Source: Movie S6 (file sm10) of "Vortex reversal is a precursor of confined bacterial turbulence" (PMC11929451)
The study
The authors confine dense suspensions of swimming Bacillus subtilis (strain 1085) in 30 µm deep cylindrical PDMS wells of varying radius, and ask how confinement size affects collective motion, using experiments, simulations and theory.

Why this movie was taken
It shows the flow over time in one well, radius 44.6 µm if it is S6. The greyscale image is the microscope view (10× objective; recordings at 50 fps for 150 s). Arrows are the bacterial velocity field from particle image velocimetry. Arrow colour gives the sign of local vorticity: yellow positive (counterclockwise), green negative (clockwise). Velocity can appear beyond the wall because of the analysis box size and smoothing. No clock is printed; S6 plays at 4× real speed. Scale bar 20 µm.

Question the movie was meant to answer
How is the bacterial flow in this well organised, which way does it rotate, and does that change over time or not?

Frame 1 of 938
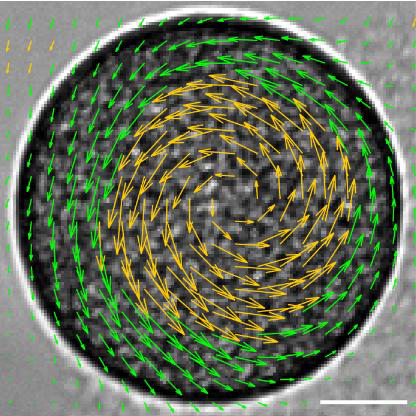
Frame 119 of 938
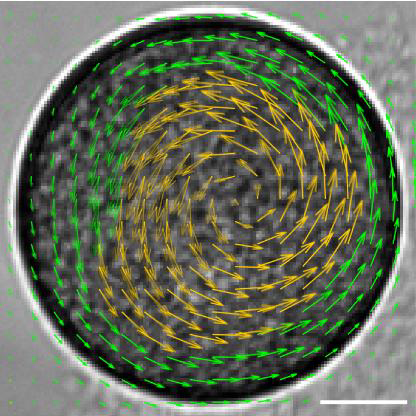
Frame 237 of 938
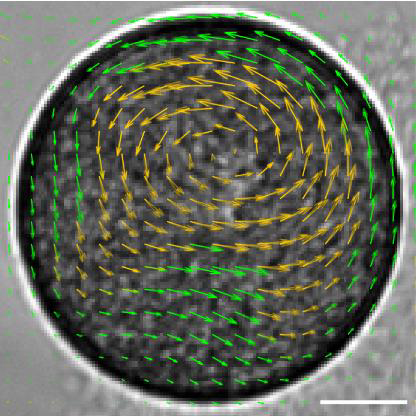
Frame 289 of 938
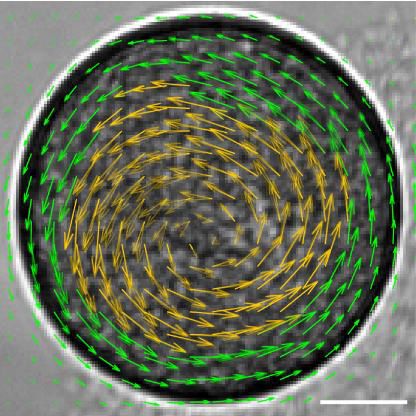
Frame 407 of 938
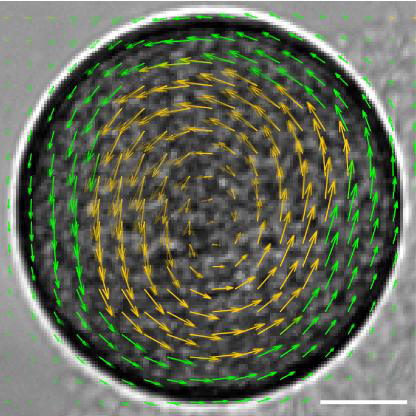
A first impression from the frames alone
A closed clockwise counter-swirl appears once and is then absorbed: a probable failed reversal. Seen (frames examined for the notes): mean flow falls to about 40%, the main swirl occupies one half, and the other half closes into a clockwise swirl with weak backflow along the wall for about a second. Frame 54 shows the preceding state, a broad straight stream cutting across one side, and frame 81 shows slow counterclockwise flow afterwards. No other closed counter-swirl was found in 938 frames, even in the equally slow breakdown near frame 495. Inference: this well may lie close to the reversing regime, with handedness held by whichever swirl is larger. If so, reversal would be a rare event rather than forbidden.

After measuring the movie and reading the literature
Stable bacterial swirl briefly grows an opposing swirl
In one small well where swimming bacteria circle one way for 150 seconds, an opposite-turning swirl forms beside the wall once, for about one second, and disappears without reversing the flow; what causes it, and whether it is a failed reversal, is untested.

What is missing comes first. The velocity analysis could not be rerun with less smoothing, no second stable well was available, and nothing here tests a cause. The finding is one event in one well.

That well holds one counterclockwise vortex of bacteria for 150 s. I digitised the drawn arrows in every second frame, the sampling supplied. The rebuilt spin trace dips near 9, 38 and 78 s as Fig. 1E does, and frame 487 matches its green snapshot, so this is the 44.6 um well.

The event is there. Between frames 53 and 55 the stream crossing the well bends away from the lower wall and a clockwise loop closes. For about 1 s spin is 0.28-0.37 of its median; by frame 65 one vortex fills the well again. A strict closed-loop test passes in 3 of 469 frames, all within the event; frame 59 narrowly fails. The equally deep dip near frame 491 has no closed clockwise loop, although 14% of its outer positions run backwards, so backflow alone is not distinctive. The reader's frame 81 is a later, separate slow moment.

Is it a failed reversal? On file sm11, whose sign changes match Fig. 1F (46.7 um), the detector finds counter-swirls in 50 of 235 frames and within one sampled frame of 9 of 9 sign changes. This is weaker than it looks: near zero net spin, opposite swirls are almost required. More useful, 10 paired episodes ended with 3 lasting changes of direction and 7 without. Of the 7, 3 include temporary sign changes, 3 nearly reached zero, and only 1 turned back with substantial spin, as the stable well did. Pairs therefore do not guarantee reversal, and the main event resembles a mild excursion along that route. That it was noise-driven, that the well is near threshold, and that the larger swirl wins are untested. A start-up transient or ordinary random deformation remains possible.

Much is implicit in the paper. Fig. 1E plots the 9 s dip, Fig. 1F plots brief zero approaches, and Fig. 2C shows wells at 44-46 um with finite correlation times. The authors leave noise to future work. The counter-swirl inside this stable well is not shown in the figures I viewed; supplement figures were read as captions only. Four searches found no separate report.

Decisive test: in the authors' existing recording of about 400 wells, count counter-swirl episodes below 46 um, test whether they are spread through 150 s or cluster early, and measure the fraction that reverse as radius grows.

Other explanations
(1) Ordinary random deformation, unrelated to the reversal route: an equally deep spin dip at 78 s has no counter-swirl, and sm02, a smaller well apparently in the disordered regime, also shows opposite swirls. About 20%. (2) Start-up or confinement relaxation: the only event is at 9 s, and a smaller dip occurs near 4-5 s, so the start was not perfectly steady; against it, a dip of equal depth recurs at 78 s. Cannot be excluded, about 15%. (3) PIV, smoothing or drawing artefact: the loop spans more than the 10.4 um Gaussian sigma over several consecutive sampled frames, temporal smoothing is only 0.04 s, and the published spin trace dips at the same time; but that trace comes from the same PIV, so it is not independent. About 4%. (4) Splice or duplicate frame: no repeat among 469 frames. Under 1%.

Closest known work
PMC11929451 (source; the only paper opened): same system, reversal through a two-vortex state, spin dip of this event plotted. What is left as new: the counter-swirl that accompanies the dip, in one stable well. PMC5095218 (abstract opening only): ring-confined semen, stable rotation in either direction and self-sustained or damped rotation oscillations; an annulus, no counter-swirl mentioned in what I read. PMC6203773 (abstract opening only): bacterial vortex lattices between pillars. PMC12708656 (abstract opening only): bistability and hysteresis at onset of active nematic turbulence, unbounded simulation. No report of failed reversals in a stable well appeared in 4 of 4 searches; these cover open papers' titles and abstracts only.

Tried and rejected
Maximal circular loop radii as an area ratio: rejected, the fit saturates near 0.54 R, so the first reader's 'larger swirl holds handedness' stays untested. Outer retrograde fraction alone as detector: rejected, reaches 13-14% in frames without a closed loop. sm02 and sm06, opened as maps of the same well, proved to be other movies, so no independent vorticity map of this well was obtained. Views of four folders not opened in this session failed. Rerunning PIV: not possible, decoded frames are 0.32 s apart with arrows drawn over them.

